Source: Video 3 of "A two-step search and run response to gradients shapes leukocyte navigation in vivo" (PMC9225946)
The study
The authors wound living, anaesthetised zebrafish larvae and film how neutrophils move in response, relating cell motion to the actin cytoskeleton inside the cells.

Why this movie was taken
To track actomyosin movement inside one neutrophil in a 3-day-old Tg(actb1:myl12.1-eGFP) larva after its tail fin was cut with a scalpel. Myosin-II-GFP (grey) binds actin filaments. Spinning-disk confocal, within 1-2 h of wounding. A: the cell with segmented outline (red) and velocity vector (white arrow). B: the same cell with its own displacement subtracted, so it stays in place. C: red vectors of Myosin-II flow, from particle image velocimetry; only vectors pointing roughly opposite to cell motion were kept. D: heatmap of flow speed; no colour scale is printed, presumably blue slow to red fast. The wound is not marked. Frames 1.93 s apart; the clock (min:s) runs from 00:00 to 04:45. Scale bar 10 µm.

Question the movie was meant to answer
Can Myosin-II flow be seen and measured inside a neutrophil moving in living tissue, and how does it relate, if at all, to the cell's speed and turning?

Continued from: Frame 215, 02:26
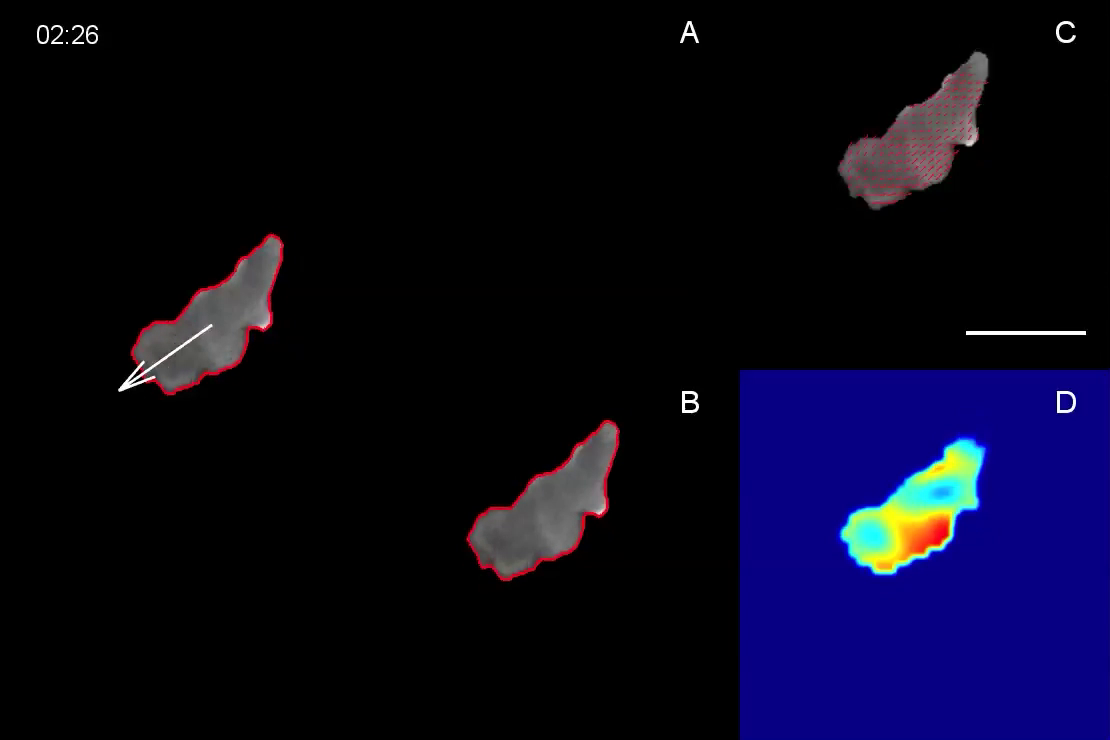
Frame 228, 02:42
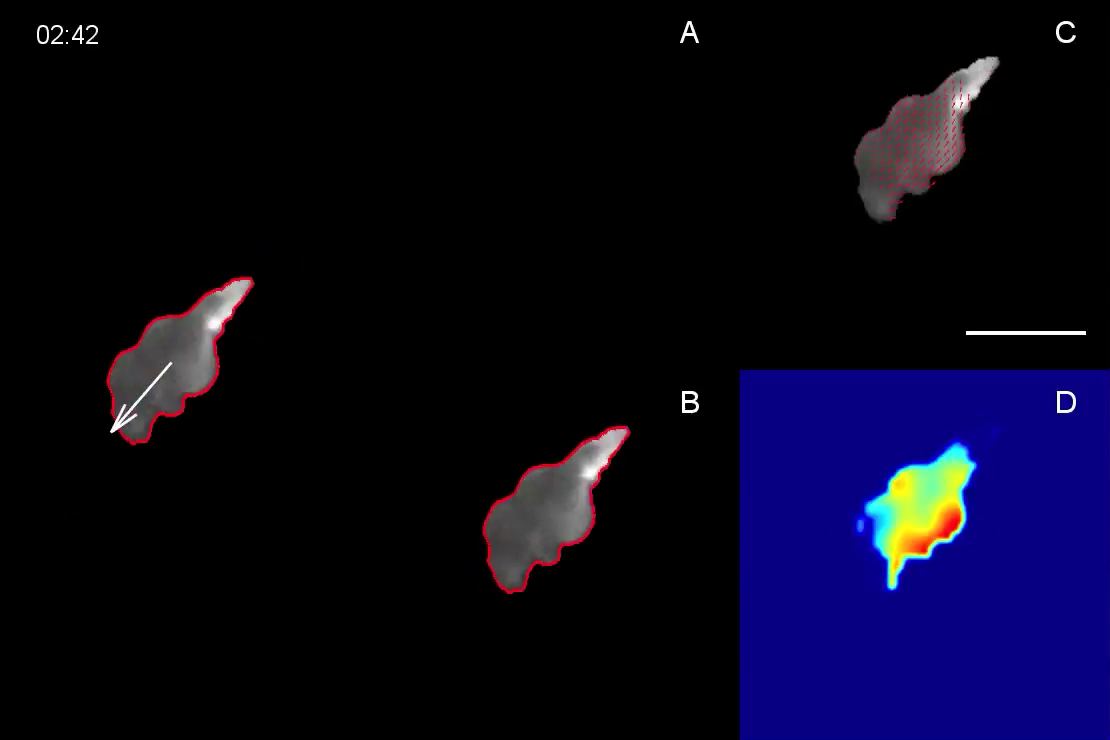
The neutrophil switches to a new front and clears its snagged rear, turning about 15° as it goes. Its old leading lobe stalls by 02:34. Speed then doubles at 02:36, as heading swings away from that lobe, climbs to almost 30 µm/min by 02:38 and falls to about 13 µm/min by 02:42. A new lobe extends nearly 3 µm on the newly favoured side, probably by actin assembly, but becomes distinct only after the swing begins.

The rear stub stays almost fixed in the tissue, drawn into a spike as the body advances, then is absorbed by 02:40, so the surge peaks as the rear comes free. Myosin-II-GFP spreads into the neck before the surge and intensifies as the tail narrows, consistent with contraction freeing the rear, although compaction could contribute. The bright tail retains almost no measured flow by 02:42.

Flow strengthens and spreads with speed. Beforehand it was fastest on the flank toward which the cell turned, so the 02:26 note dismissed this asymmetry too soon. Earlier turns showed the opposite bias, however, and snagging may inflate this one.

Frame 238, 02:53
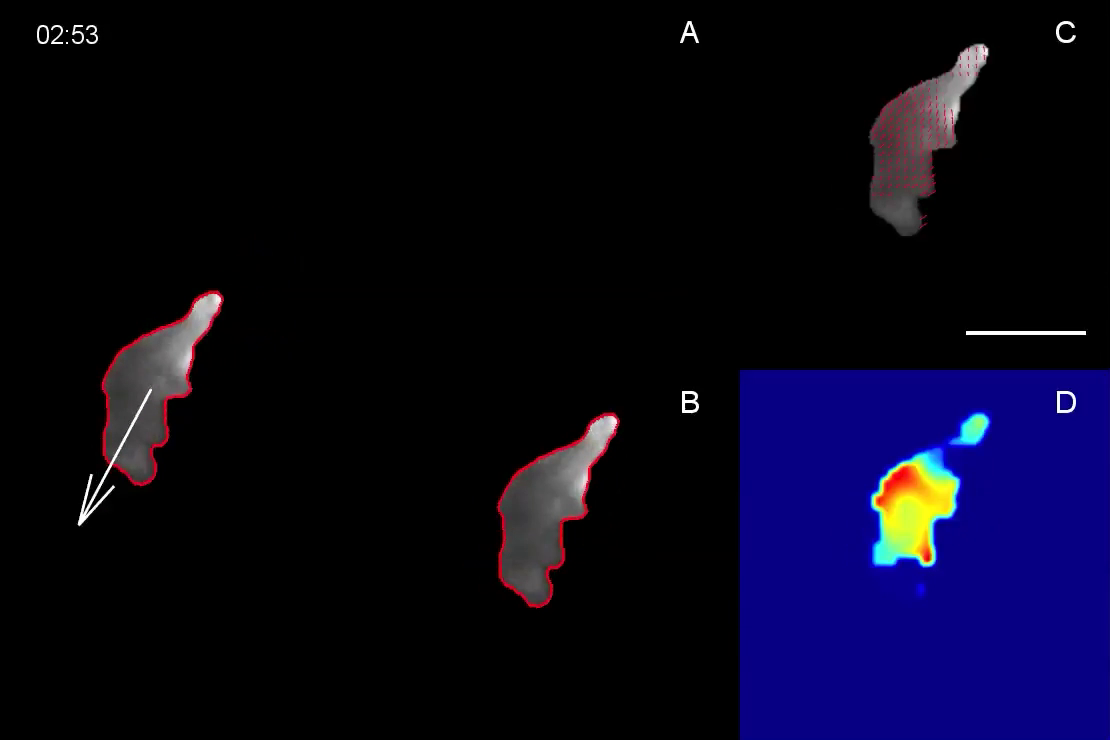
The neutrophil commits to its newest lobe: it slows by about a third at 02:44, then speeds up about 2.5-fold by 02:51. The lobe lengthens and sharpens by 02:47, and the heading turns about 12° toward it mainly afterwards, so protrusion, probably actin-driven, precedes this turn.

Both body shoulders stay almost fixed in the tissue while the bulging flank beside the lobe draws in. The tail is pulled forward about 3 µm. Myosin-II-GFP loses its bright neck spot and forms a streak along the shrinking flank, consistent with cortical contraction, though folding could add signal.

Flow is fastest on this inner flank before and during the early turn, even at the slowest moment, when displacement subtraction inflates it least. This supports the inner-flank bias seen before the last turn. By 02:53 the strongest patch is on the outer shoulder, where lag may inflate it. The leading tip retains almost no rearward flow, so measured retrograde flow need not extend into the advancing edge.

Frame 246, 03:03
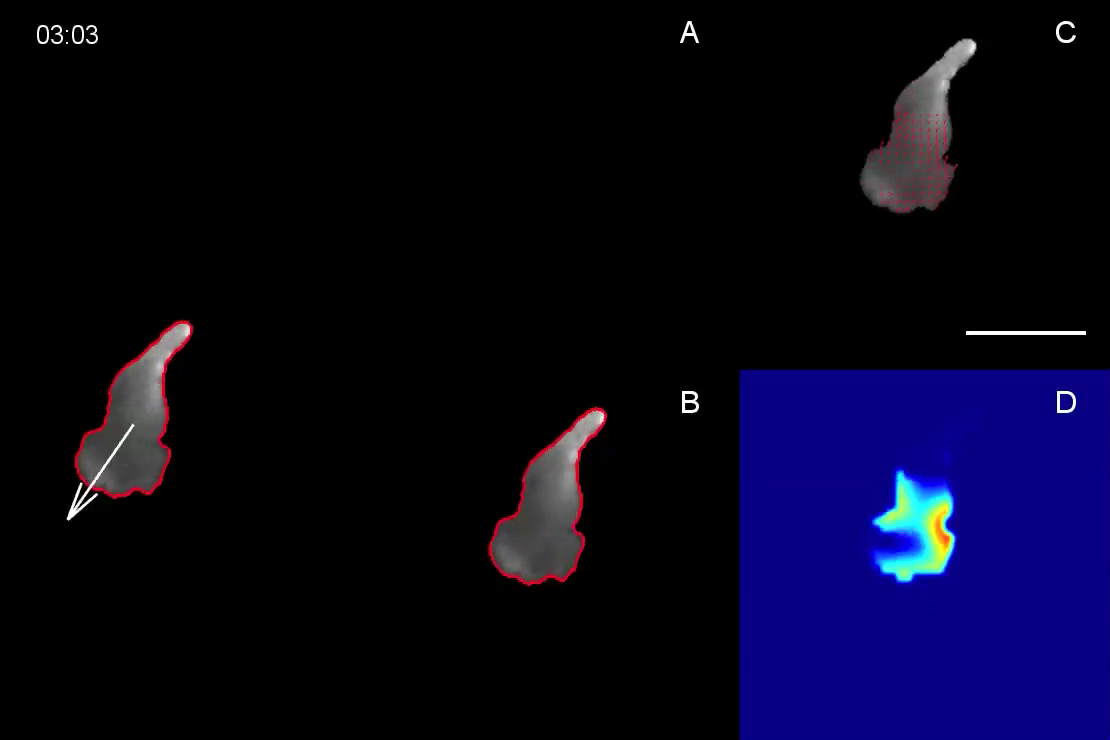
The neutrophil rebuilds its front and draws up its rear. Its narrow lobe merges into a broader front by 02:57, so the 02:53 note's commitment to that lobe was short-lived. Forward advance then nearly stops while a new lobe bulges on the opposite side, probably through actin assembly. Heading swings about 9° toward it only by 03:03, so protrusion again precedes turning.

The shoulder beside the old lobe withdraws, and Myosin-II-GFP condenses there to a bright spot, then fades. The tail comes forward about 3.5 µm. This fits rear and cortical contraction, although folding could add signal.

Speed rises about 40% by 02:57, then halves by 03:01. Flow reaches the leading tip at the peak, then weakens broadly, but one flank stays fast. Both flanks barely move in the tissue, so lag alone does not explain this asymmetry. The fast flank lies outside the new turn and the favoured lobe has little retained flow, weakening the inner-flank rule.

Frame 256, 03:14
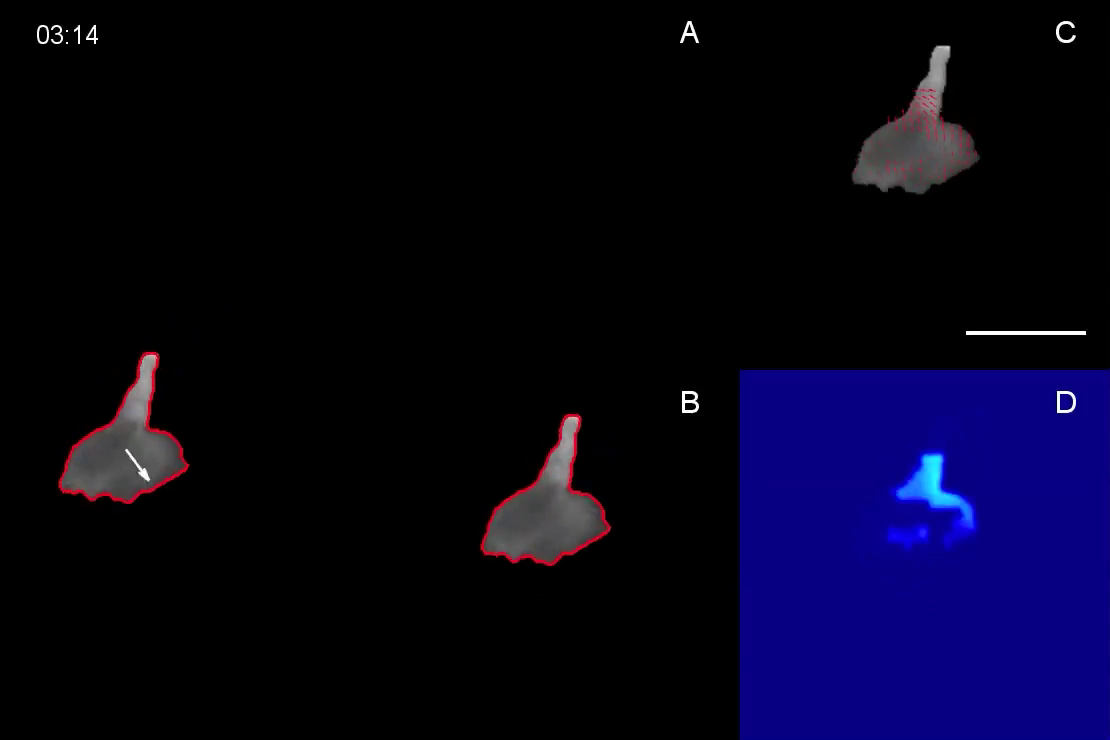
The neutrophil gathers its contents into a fan-shaped front while braking and turning about 70°. The front gains only about 0.5 µm forward but widens from roughly 8 to 11 µm, first on the old heading's side, then increasingly on the other. The tail tip comes forward nearly 4 µm, and the mid-body narrows into a stalk bright in Myosin-II-GFP. Contraction there probably squeezes contents forward while actin assembly extends both lobes, though a compacted stalk would also look brighter.

Heading starts swinging by 03:05, crosses the cell axis by about 03:09 and keeps turning as speed falls by roughly three-quarters overall. Fast flow precedes this on the inner flank, reviving that bias; the opposite swing noted at 03:03 was short-lived. However, the other lobe initially kept pace with the cell, which could explain its low flow.

Flow weakens with speed. By 03:14 it lies mainly in the tail neck, tilted across the stalk, so the swinging tail probably contributes more than retrograde flow.

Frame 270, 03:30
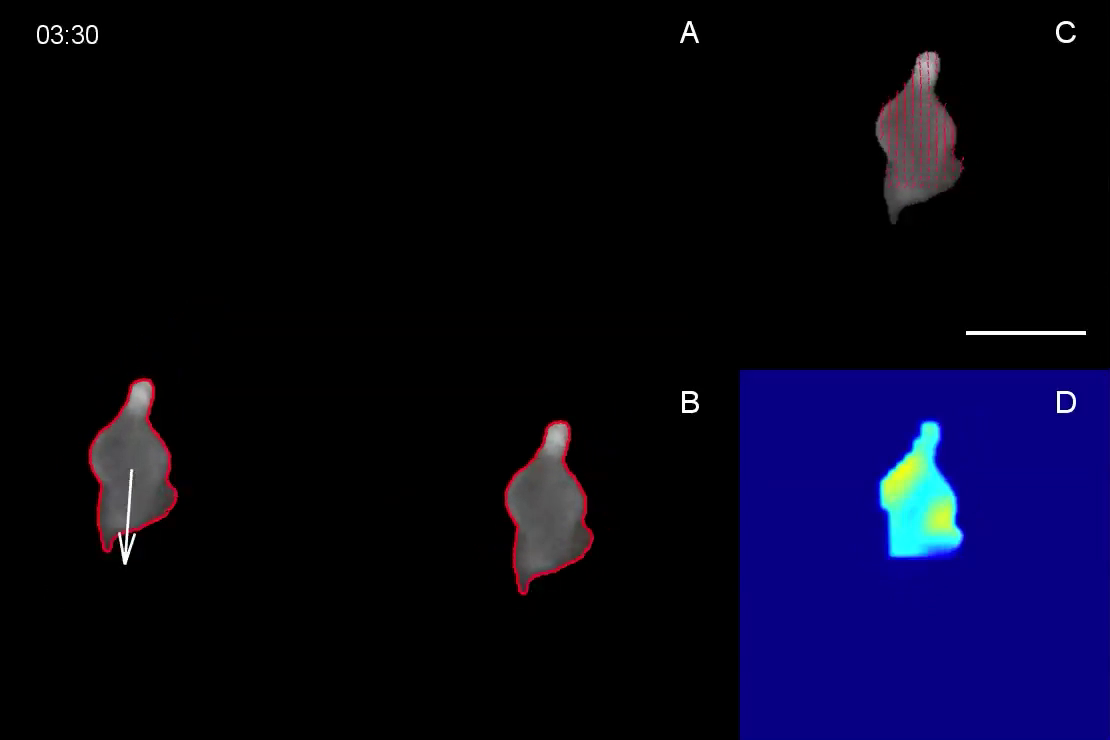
The neutrophil abandons its fan-shaped front and rebuilds a single, forward-pointing one. At its slowest, near 03:16, its heading swings still further sideways, then snaps back by about 75° by 03:20, so the turn reported at 03:14 was not sustained. The wing opposite that swing pulls in, and by 03:22 a bud emerges midway along the front, probably by actin assembly. It widens into a new leading lobe as the cell narrows from about 11 to 7 µm and speed climbs from about 5 to 13 µm/min, while the heading wobbles by roughly 25° about the cell axis. The Myosin-II-rich stalk shortens to a bright knob, consistent with rear contraction moving contents forward.

Flow first traces the withdrawing wing, so some is lobe retraction, while the new bud retains almost none. As speed rises, flow spreads almost cell-wide, with peaks on both flanks, as around 02:05. This fits two-sided flow accompanying fast, straight movement, but the shoulder beside the withdrawn wing stays nearly fixed in the tissue and the tail lags, so displacement subtraction inflates both.

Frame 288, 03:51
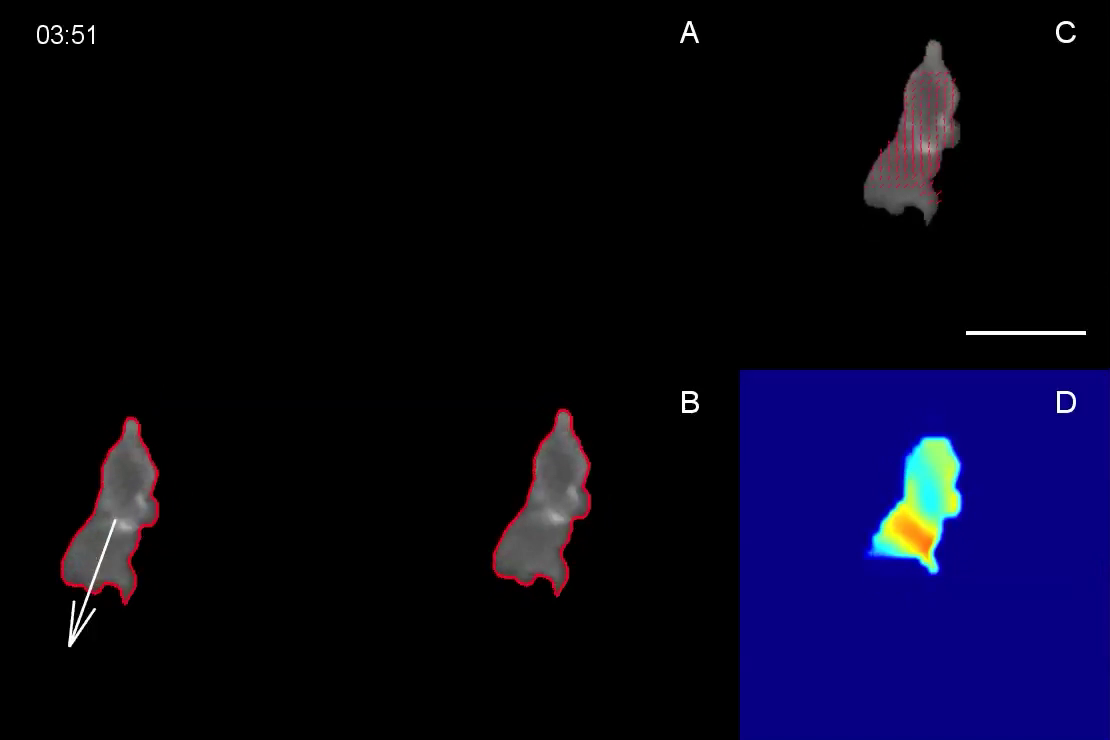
The neutrophil turns its narrow leading tip into a broad front, then surges. Heading begins to swing by 03:32, as the narrow tip lengthens; the tip then swells into a lobe by 03:38, probably through actin assembly, and the rest of a swing of over 20° follows by 03:40 before easing back. Protrusion and turning therefore overlap here, and the two-sided flow at 03:30 did not herald sustained straight movement.

The outer shoulder stays almost fixed in the tissue, shrinking to a nub by 03:47. Myosin-II-GFP then brightens there and across a new waist, while the tail thins and dims. Contraction has probably shifted from tail to waist, although folding could add signal.

Speed fluctuates, bottoms at about 9 µm/min near 03:47, then nearly doubles. Flow withdraws from the rear body and builds behind the leading edge, already strong at the slowest moment, when displacement subtraction inflates it least. From 03:43 to 03:47 Myosin-II texture in the front third moves rearward in the tissue itself, at roughly 3–6 µm/min, the most sustained such movement so far. This is good support for genuine frontal retrograde flow, here preceding acceleration, though one sequence cannot show it causes the surge and lobe retraction could contribute.

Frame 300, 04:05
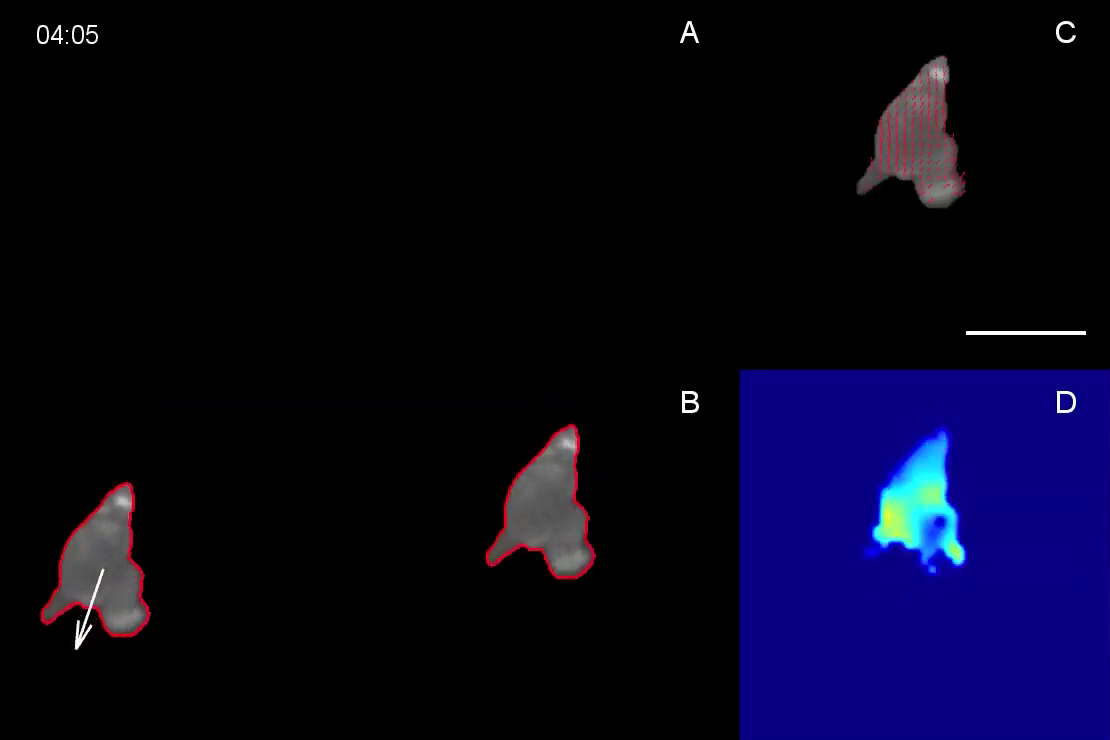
The neutrophil completes its surge by pulling its rear forward, then splits its front. Speed climbs to about 23 µm/min at 03:55, dips, then peaks at about 28 µm/min at 03:59, and drops to 11 µm/min by 04:03. The tail tip lags until 03:57, then is pulled in about 3 µm within 4 s, so the peak coincides with rear retraction. The outer nub is absorbed, and Myosin-II-GFP condenses at the waist into an intense spot that moves about 2 µm rearward in the tissue itself by 03:57, then stays put and dims as the tail closes in. Displacement subtraction cannot create that motion, so this is strong evidence for genuine retrograde flow, unless contraction passed between successive sites. Waist contraction was therefore transient, probably helping retract the rear.

Measured flow peaks around this spot, where tail lag also adds, and at the base of the front spike. Heading swings about 10° toward the spike, which swells into a lobe by 04:01, probably through actin assembly. As the opposite corner extends a thin protrusion, heading returns and its base becomes a fast-flow zone, while flow in the lobe is patchy.

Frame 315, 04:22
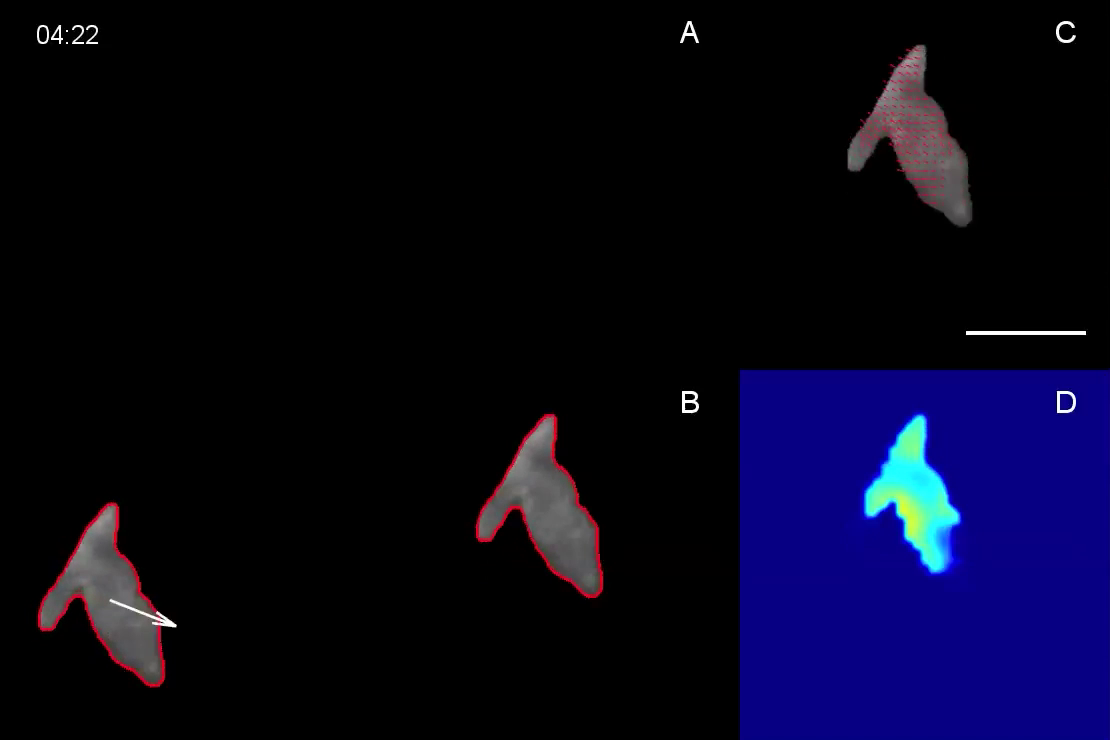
The neutrophil splits into two arms and turns almost 90°, from the thin spike toward the blunt lobe, so the return of heading reported at 04:05 did not last. The spike thickens and gains perhaps 1 µm, then stalls by about 04:12, while the lobe keeps extending, probably by actin assembly, and gains about 5 µm overall. The cleft apex barely moves in the tissue, suggesting another unlabelled obstacle. The lobe is clearly elongating before most of the turn, which comes after 04:12.

Speed dips by about a quarter, then largely recovers. Fast flow stays at the losing arm's base until 04:12, on the outside of the turn, while the winning lobe holds a near-zero patch, probably because it advances with the cell. Flow then shifts to the cleft and the lobe's inner flank, again outside the turn. By 04:22 vectors run across the cell as heading overshoots the lobe's axis, and the nearly stationary tail probably adds lag.

The bright Myosin-II-GFP spots in tail and lobe fade, so this turn needs no conspicuous motor cluster.

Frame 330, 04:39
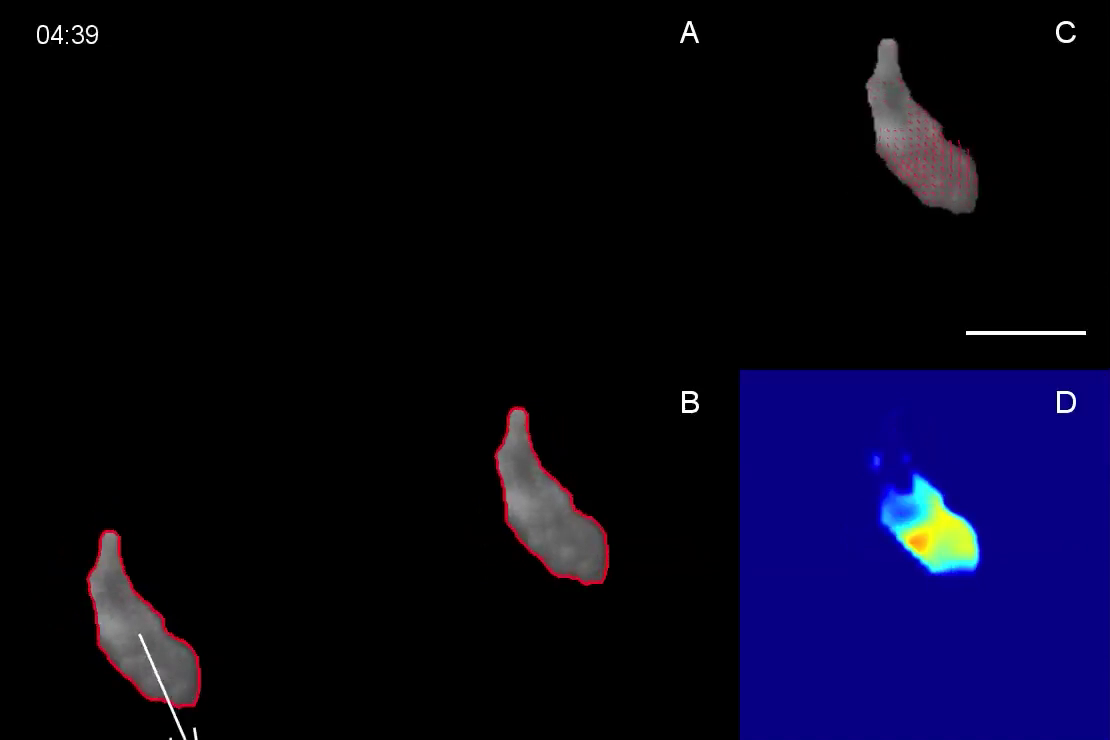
The neutrophil settles its contest in favour of the blunt lobe and becomes single-fronted again. The losing arm collapses to a thin thread by 04:28, then a bright nub, and is absorbed by 04:39. Its tip travels back toward the body in the tissue itself, so this is active withdrawal, probably contractile, and not just being left behind. Heading swings back about 45°, aligning with the cell axis, so the near-90° turn reported at 04:22 was largely an overshoot, probably exaggerated by the arm's mass shifting inward.

Speed nearly doubles by 04:28, while the arm collapses, then fluctuates. The front gains about 3 µm and broadens; the tail follows about 2 µm, mostly later, and thins. Myosin-II-GFP brightens on the flank where the cleft closed, consistent with contraction or folding, yet measured flow there is low.

Flow leaves the tail as it catches up and concentrates in the front half, first on the outer flank, then on the inner flank as heading swings another 15°. The slowing front may inflate this.

